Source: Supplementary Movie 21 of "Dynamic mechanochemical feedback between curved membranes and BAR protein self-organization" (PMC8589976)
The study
The authors examine how the curved, membrane-binding BAR protein Amphiphysin interacts with membranes that already have some shape, using stretchable artificial lipid bilayers, computer modelling and living cells.

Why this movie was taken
It is the live-cell part of the work. Normal human dermal fibroblasts overexpress a fluorescent membrane marker and fluorescently tagged Amphiphysin 1, whose overexpression is already known to cause some spontaneous membrane tubulation. The methods give eGFP-mem and Amphiphysin-mCherry. The same cell is shown in two channels, probably membrane marker on the left (green box) and Amphiphysin on the right (magenta box); the frames do not name the channels. Insets at lower left of each panel magnify the boxed region. Cells sit on a fibronectin-coated elastic PDMS membrane, imaged by epifluorescence (60x) every 3 s: about 2 min at rest, 3 min at 6% nominal stretch, 3 min during and after release. A label at upper right gives the mechanical state; the clock runs from 0 to 426 s. Scale bar 5 µm.

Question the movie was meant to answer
Does stretching the cell and then releasing it change the membrane or the Amphiphysin signal, including any tubes, and if so when and where?

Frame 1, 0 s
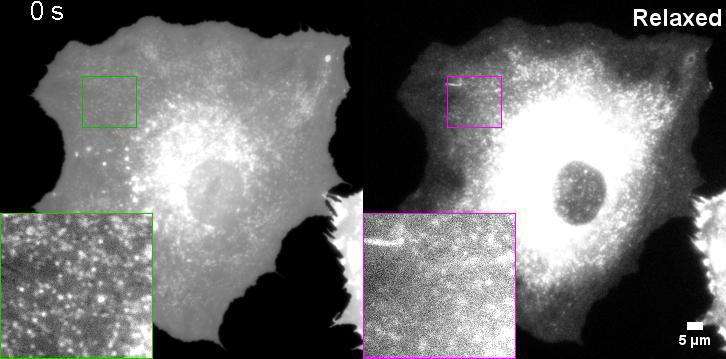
A spread dermal fibroblast sits at rest, its thin lamella anchored to fibronectin on the elastic sheet. Its plasma membrane is held under tension by adhesions and the actin cortex. The membrane marker outlines the whole cell and also labels many puncta, probably endosomes and other vesicles, which crowd around the nucleus.

Amphiphysin 1 is a crescent-shaped N-BAR dimer that binds curved, negatively charged membrane, and at high density it can bend membrane into tubes. In other work it helps shape endocytic necks and recruits dynamin. Here its signal is saturated around the nucleus, where the thick cytoplasm probably holds much soluble protein along with internal membranes. The nucleus itself is dimmer.

In the boxed lamella, Amphiphysin already coats one short structure, at least about 4.5 µm long, straight for most of its length and faintly hooked at its inner end, among faint spots. It is probably a spontaneous tubule caused by overexpression, and the membrane marker shows no clear matching line, perhaps because a thin tube adds little to the bright, crowded surrounding membrane.

Stretch should raise tension and draw on membrane reserves. Release should leave excess membrane that folds or buds, giving Amphiphysin ready-made curvature to bind. This resting tubule means that any later tubes must be judged against an existing baseline.

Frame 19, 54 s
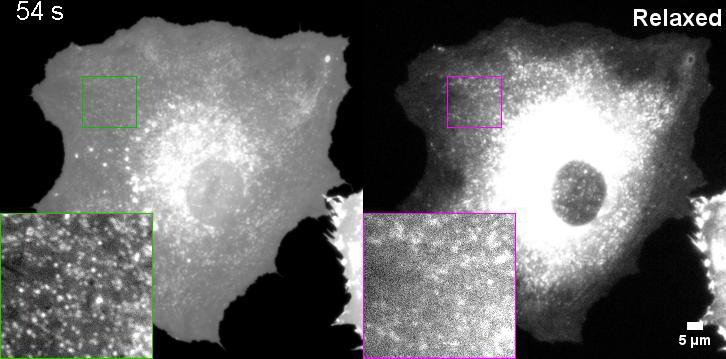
The resting cell takes down its Amphiphysin-coated tubule without any stretch. The tubule, hooked at its inner end, keeps about 4 µm of length through 27 s. From 30 s the coat is lost from that inner end, and by 36 s only about 2 µm remains, at the end nearer the cell margin; this stub is faint at 45 s and no clear line is left at 54 s. Focus drifts over this period, but neighbouring Amphiphysin spots are still resolved as the line goes, so defocus alone is an unlikely explanation.

The tube may have been cut by dynamin, which Amphiphysin recruits in other systems, or pulled back into its parent membrane as the coat detached. These frames cannot separate scission, retraction and uncoating, because the membrane marker never resolved this tube among its crowded spots. The cell outline and the larger membrane-marked vesicles hardly change, so this is local turnover rather than a whole-cell response. The resting baseline is therefore dynamic: a tubule can vanish within about half a minute.

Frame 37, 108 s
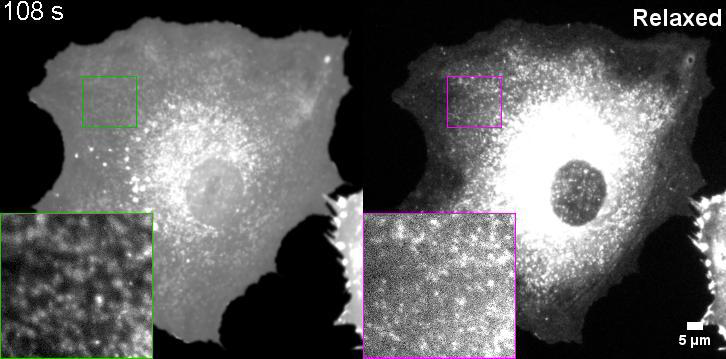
The resting fibroblast keeps Amphiphysin in spots and builds no clear replacement for the lost tubule, so at this expression level tubulation looks occasional rather than continuous here. The spots in the boxed lamella stay scattered and none clearly grows into a line. Several are stable: one compact spot, and a loose oblique row of fainter ones, hold their places throughout. They are probably endocytic sites or small vesicles with curved membrane for the N-BAR domain to bind, though these frames cannot identify them.

The fine membrane-marker spots blur abruptly at 66 s, return crisp for a single frame at 96 s, and blur again, while Amphiphysin spots become crisper during the blur. This is a focus shift, not loss of vesicles or new Amphiphysin recruitment. The two signals may peak at different heights in the lamella, or the channels may focus differently.

The larger membrane-marked vesicles nearer the nucleus hold almost the same arrangement, and the margin barely moves, consistent with steady adhesion and little net change in spread area. This is the pre-stretch baseline: dynamic locally, stable across the cell.

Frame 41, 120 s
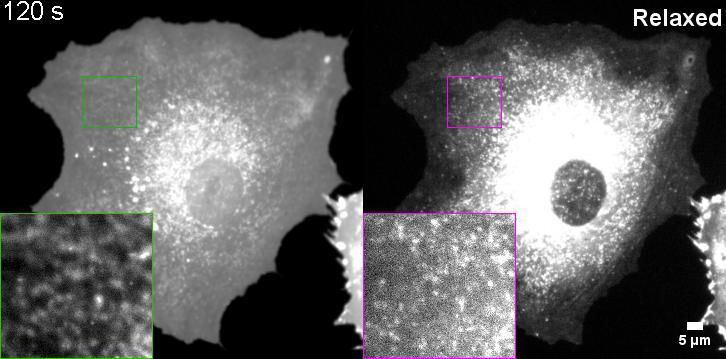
The resting fibroblast stays mechanically quiet: its margin and the larger membrane-marked vesicles near the nucleus hold their places, so adhesion and spread area remain steady. The exception is in the boxed lamella, at its edge nearer the nucleus. There, a cluster of faint membrane-marker spots at 108 s sharpens over the next 12 s into a short, bright streak, roughly 2 µm long and possibly continuing beyond the box. A bright vesicle nearby barely changes, so a general focus shift does not easily explain it.

The streak may be a tubular endosome, a small membrane fold, or a carrier moving into focus. Amphiphysin shows only spots there and no clear matching line, so nothing suggests that its coat is shaping this membrane. Elsewhere, Amphiphysin spots shift and flicker without joining into a tube. An elongated membrane signal can therefore arise at rest, which matters when judging later structures after stretch and release.

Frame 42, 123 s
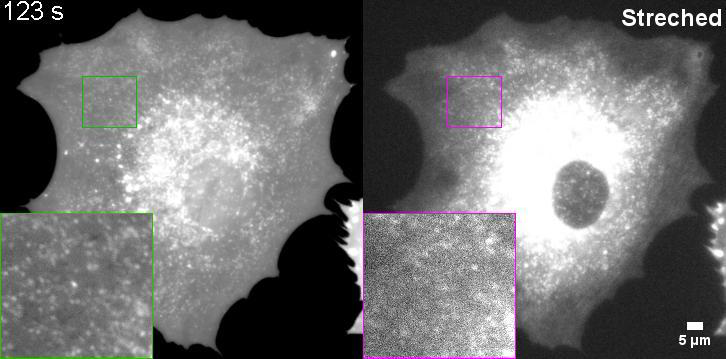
The fibroblast is pulled outward by its substrate within one 3 s interval, far faster than it could crawl. Its internal landmarks spread apart by about 7% along one axis and 5.5% along the other, or roughly 13% in area, which matches the nominal 6% biaxial stretch, so its adhesions are transmitting essentially all of the strain. The nucleus also enlarges by several percent in area, suggesting that the cytoskeleton carries some load inward.

Between pointed, probably adherent corners, the edge now forms smoother, more concave arcs, as expected if edge tension rises. The added projected area probably comes from unfolding membrane reserves, because a bilayer can stretch elastically only a few percent in area before it ruptures; in other fibroblasts 6% strain is accommodated by flattening ruffles (PMC4490354). No unfolding is resolved here.

Amphiphysin spots blur and the background rises even outside the cell, while membrane-marker spots sharpen, so focus and contrast changes prevent reading this as uncoating. The image-fixed box now samples shifted membrane, so the streak's absence there is also inconclusive. No Amphiphysin tube is evident.

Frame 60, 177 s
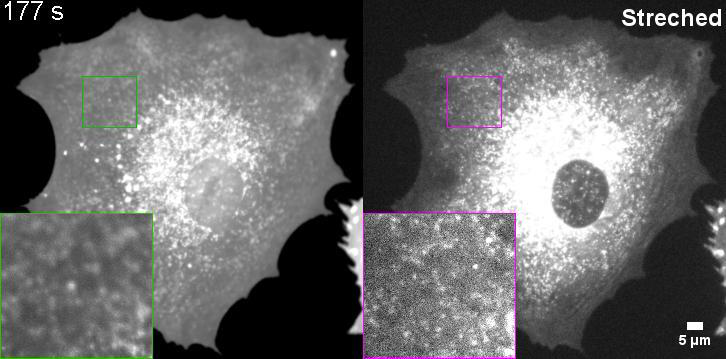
The fibroblast holds the imposed stretch without visibly yielding. Its concave edge arcs and pointed corners stay in place for 54 s and internal landmarks drift by under 1%, so its adhesions neither slip nor release noticeably and the cell does not spread further. Membrane tension may still be relaxing as reserves unfold or vesicles fuse, but neither is resolved here.

Amphiphysin keeps its spotted distribution under stretch. The spots fade almost completely for a single frame at 132 s and are back at 135 s, and membrane-marker spots blur and sharpen with them, so this is refocusing, not coat loss and reassembly. The compact spot and the oblique row seen in the boxed lamella at rest are still there, simply carried along with the stretched membrane. The spot is probably a stationary endocytic site or docked vesicle that survived the stretch, though its identity is unknown.

No spot extends into a clear tube. That fits raised tension opposing tubulation, but the resting cell also went more than a minute without one, so suppression is not demonstrated.

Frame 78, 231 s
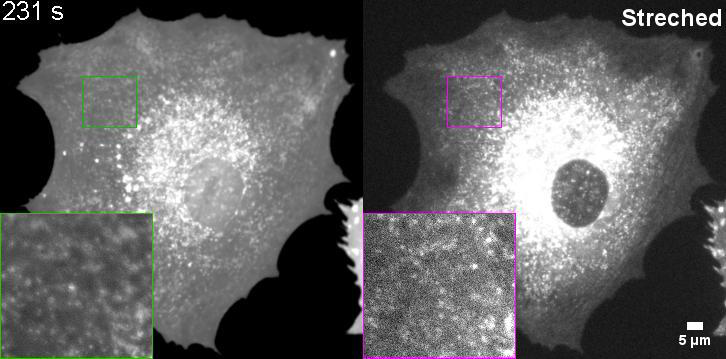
The stretched fibroblast remains in a mechanical holding state. Its concave edges and pointed corners keep their positions for another 54 s, so its adhesions still bear the load with no visible slip or spreading. Tension could still be relaxing through membrane trafficking or cortical remodelling without moving the margin.

Amphiphysin stays mainly in spots. The compact spot in the boxed lamella persists throughout, as it has since the resting period, which favours a docked vesicle or long-lived membrane site over a brief endocytic event. The bright, equally stationary membrane-marker spot in the box lies elsewhere, so it is probably a separate structure.

The oblique row of Amphiphysin spots, already present at rest, looks most continuous around 219-225 s over roughly 5 µm, but is grainy again at 231 s. Because focus changes at the same time and the row predates the stretch, this is better read as neighbouring spots blending than as a new tube. Sustained stretch has therefore produced no convincing tubulation or lasting Amphiphysin redistribution.

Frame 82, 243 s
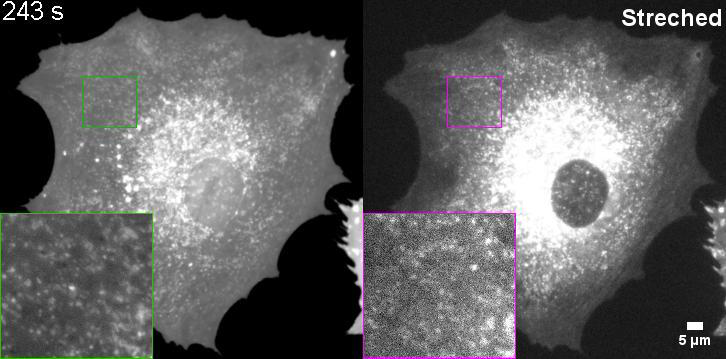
The stretched fibroblast stays in its holding state: its margin, concave arcs and larger membrane-marked vesicles keep their places for another 12 s, so its adhesions still carry the strain without visible slip.

In the boxed lamella, Amphiphysin remains on the compact spot, now a stable site for the whole four minutes so far, and on the oblique row. The row looks like a nearly continuous line, roughly 4 µm long, at 240 s, then becomes faint and grainy again by 243 s. It occupies the same place it held before the stretch, so it is a standing feature of this lamella, probably curved membrane sites or vesicles aligned along a cytoskeletal fibre, although a faint, sparsely coated tubule cannot be excluded.

The membrane marker shows no matching line even as its spots sharpen from 237 s, while many Amphiphysin spots soften. That opposite change points to refocusing, so neither new coat assembly nor tube growth under stretch is established.

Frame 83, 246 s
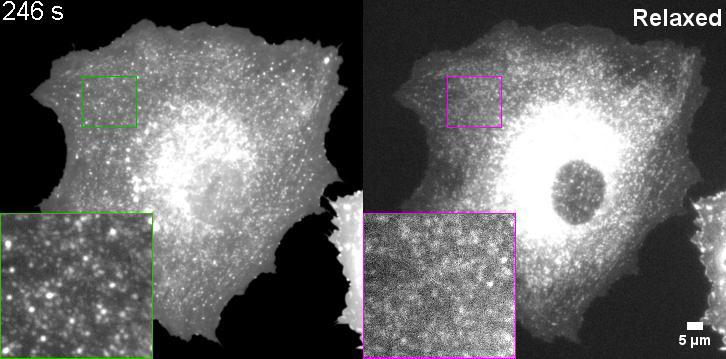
The fibroblast recoils with its substrate within one 3 s interval and packs surplus membrane into many small local deformations. Its internal landmarks close up by about 6-7% on each axis, roughly 12% in area, to within about 1% of the resting cell. The nucleus also contracts, and the taut edge arcs become finely scalloped, consistent with falling tension and adhesions that held through the cycle.

Bright, round membrane-marker spots now dot the lamella, including peripheral areas that looked smooth under stretch; the bright ones increase more than twofold in one frame. In other fibroblasts, release from 6% stretch stores excess bilayer almost instantly in passive reservoirs 0.5-1 µm wide (PMC4490354). These spots are probably such reservoirs, although refocusing onto existing vesicles may add to their number and sharpness.

Amphiphysin looks hazy but is already enriched at the reservoirs in this first frame, and the overlap of the two signals is clearly higher than at rest or under stretch. It may be binding the new curvature within seconds, gathering passively with the folded membrane, or marking sites where reservoirs form, since some spots there predate the release. The compact spot and the faint oblique row return to near their resting positions, and no tube is present yet.

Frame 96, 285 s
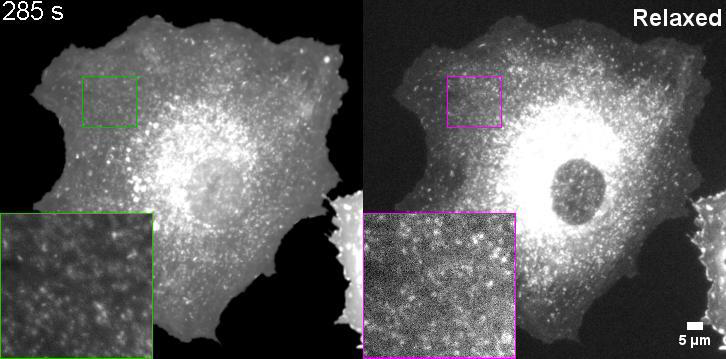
The relaxed fibroblast is taking back much of the surplus membrane it trapped on release. The bright, round membrane-marker spots stay in place rather than moving off as carriers. They dim steadily from about 252 s, losing roughly half of their excess signal across the lamella by 285 s and more in the box. Vesicles near the nucleus stay equally bright, so defocus or bleaching alone cannot explain this. Over the same period the margin creeps outward, recovering about 2.5% of cell area, mostly in the first 20-30 s and as small rounded lobes, while the cell interior hardly moves; some stored membrane may be feeding this re-extension. In other fibroblasts, such reservoirs are reabsorbed within about 2 min by an ATP- and actin-dependent process (PMC4490354); neither actin nor the return route is visible here.

Amphiphysin does not leave in step. Its signal at the reservoir sites rises slightly by 255 s and is about as strong at 285 s as at release, so coat per membrane increases, as expected if Amphiphysin holds shrinking, more sharply curved remnants, though a focus contribution remains possible. By 285 s some spots near the margin look like short dashes, perhaps early tubules. No long tube is evident in the box yet.

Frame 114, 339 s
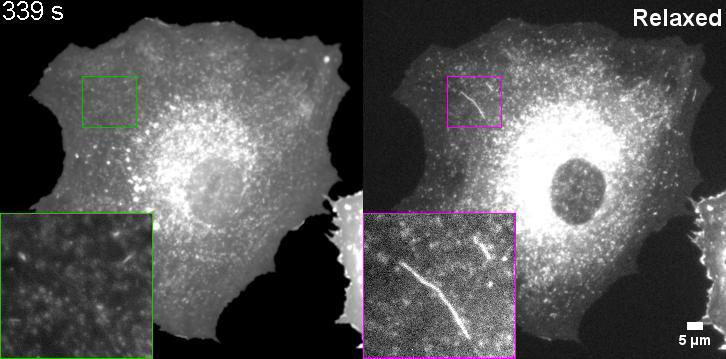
The fibroblast now builds a long Amphiphysin-coated tubule in the boxed lamella, starting just over 40 s after release. A new Amphiphysin spot at 288 s becomes a line of about 1.5 µm at 291 s, 5 µm at 303 s, 8 µm at 312 s and 11-12 µm by 339 s, so elongation runs near 0.3 µm/s and slows to about half that. The end nearer the margin stays fixed while the other advances toward the nucleus. A faint membrane-marker line, absent before, appears along its margin-side half as the coat extends, so this is probably a real membrane tube that grows with its coat rather than coat spreading on an old one.

A second tubule sprouts nearby at 318-321 s and reaches about 4 µm. Its fixed outer end is an Amphiphysin spot on or beside a bright membrane reservoir present since release, so a reservoir may seed it; the long tubule starts on no bright reservoir. A third, also about 4 µm long, grows near the opposite margin from 309 s. A separate membrane-marker streak in the box carries no Amphiphysin.

Lowered tension probably makes membrane cheaper to bend and supplies surplus area for the N-BAR coat to stabilise. A microtubule motor could also be pulling, at a speed within the range known for motor-drawn tubes (PMC5576516). Resting tubules were seen too, so a response to release is favoured, not proven.

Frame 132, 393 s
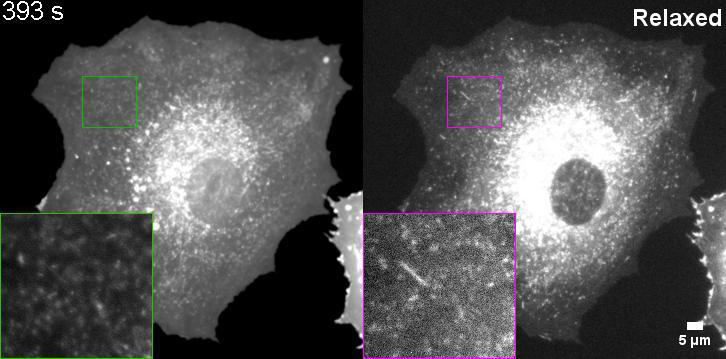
The fibroblast now dismantles its post-release tubules, so the Amphiphysin-coated state is transient even with the cell still relaxed. The long tubule in the boxed lamella holds about 12 µm until 351 s, drops to 9-10 µm at 354 s and stays there until 384 s. It then loses length quickly from its nucleus-side end, to about 7 µm at 387 s, 5 µm at 390 s and 4 µm at 393 s, still fixed at the margin-side end. Neighbouring spots stay resolved, and a faint spot persists where the inner tip had been.

This leftover suggests a break near the inner tip, perhaps by dynamin or by pulling on the coated tube, after which the remaining tube retracts or sheds its coat toward its anchor. In reconstituted systems, extending a BAR-scaffolded tube can itself cut it (PMC5576516). The faint membrane-marker line is still visible along much of the coated length up to this point, so the tube had not lost its membrane before its coat. The resting tubule also left its margin-side piece until last. The second tubule breaks into spots from about 357 s.

Short dashes still appear elsewhere in the lamella, so tubes are turning over asynchronously, probably while tension and membrane area return toward balance.

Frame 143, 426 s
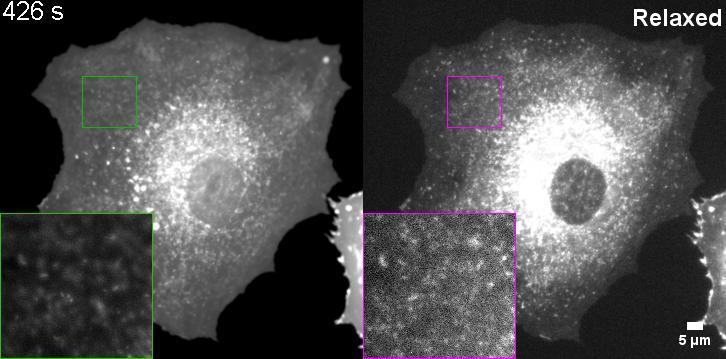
The fibroblast finishes clearing the long post-release tubule, about two minutes after it first appeared. The Amphiphysin-coated remnant shortens from about 4 to 3 µm by 396-408 s, then collapses to about 1.5 µm at 411 s and 1 µm at 414 s, and is barely detectable by 426 s. Loss again proceeds from the nucleus-side end, leaving the margin-side anchor until last, as in the resting tubule. The faint membrane-marker line disappears from the uncoated stretch by about 396 s and from the rest by about 414 s, close in time to the coat. This argues that the tube itself retracts or breaks up, rather than staying behind uncoated. Compact neighbouring spots stay visible, so defocus alone cannot explain the loss.

A nearby dash of 1-2 µm fades by 426 s without elongating. The tubule near the opposite margin, still about 4 µm long at 393 s, is down to roughly 2 µm by 411 s and a spot by 420 s, although softer focus contributes.

The margin holds nearly still and the bright post-release membrane reservoirs do not return, so the cell is probably near its new mechanical balance. Release was thus followed by rapid reservoir formation with Amphiphysin on the reservoirs, then by transient, local tubulation; with resting tubules also present in this single cell, cause remains suggestive.

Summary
The fibroblast's adhesions carry substrate strain into a membrane whose tension and spare area change with stretch. Amphiphysin, an N-BAR protein, binds curved membrane and can stabilise tubes. At rest, the cell already carried one Amphiphysin-coated tubule of about 4.5 µm (0 s), which was lost by 54 s. At 123 s the cell was strained by 5.5-7% per axis (about 13% in area) with its substrate. Until 243 s its edge arcs stayed taut, with Amphiphysin in spots, including a row already present at rest.

On release at 246 s, the cell recoiled within 3 s. Bright, round membrane-marker spots appeared across the lamella, probably reservoirs of trapped surplus membrane (PMC4490354), and Amphiphysin was enriched at them from the first frame. By 285 s they had lost about half of their excess membrane signal while Amphiphysin stayed, and the margin had crept back outward. From 288 s an Amphiphysin tubule grew to 11-12 µm by 339 s, and two of about 4 µm appeared. The long tubule shortened to about 4 µm by 393 s and was barely detectable by 426 s. Lower tension and surplus membrane probably favoured tubulation, but tension was not measured.

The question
Yes for release, with limits on cause. Release changed the membrane signal at once: round spots appeared across the lamella at 246 s and then faded over the next minute or more. Amphiphysin changed in two steps: it was enriched at these spots within 3 s, then formed tubules in the boxed lamella and near the opposite margin (288-339 s) that were largely cleared by 393-426 s. Stretch itself (123-243 s) altered cell shape but produced no convincing tube or lasting Amphiphysin redistribution.

Cause is not established. This is one cell with a tubule already present at rest (0-45 s), and focus drifts. A faint membrane-marker line appeared and vanished with the long tubule, so it was probably a membrane tube that grew and was lost with its coat; the frames cannot show whether Amphiphysin drove it or stabilised a tube pulled by something else.

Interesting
The long tubule kept its margin-side end fixed, grew toward the nucleus at up to 0.3 µm/s and was lost from the nucleus-side end; the resting tubule also left its margin-side piece until last. This suggests anchorage, perhaps with microtubule-directed pulling, whose known speeds cover this range (PMC5576516). The polarity is well supported in these two tubules, the mechanism is not. Imaging microtubules, with nocodazole or dynein inhibition, would test it.

Amphiphysin stayed on reservoir sites as their membrane signal fell, and the second tubule grew from a spot on or beside a surviving reservoir, whereas the long one began at no bright reservoir. Amphiphysin may be reshaping reservoirs into tighter curvature, some of which become tubes. Confidence is good for the enrichment, low for the conversion. Faster TIRF of both signals, with actin inhibition to delay reservoir recovery, and a tagged non-binding control would test it.

One Amphiphysin spot kept its place in the lamella for the whole 426 s, moving out and back with the stretch, perhaps a long-lived clathrin plaque, caveola cluster or docked vesicle. Persistence is well supported; identity is unknown. Clathrin, caveolin and dynamin co-labelling with FRAP would distinguish a stable coat from exchanging protein.

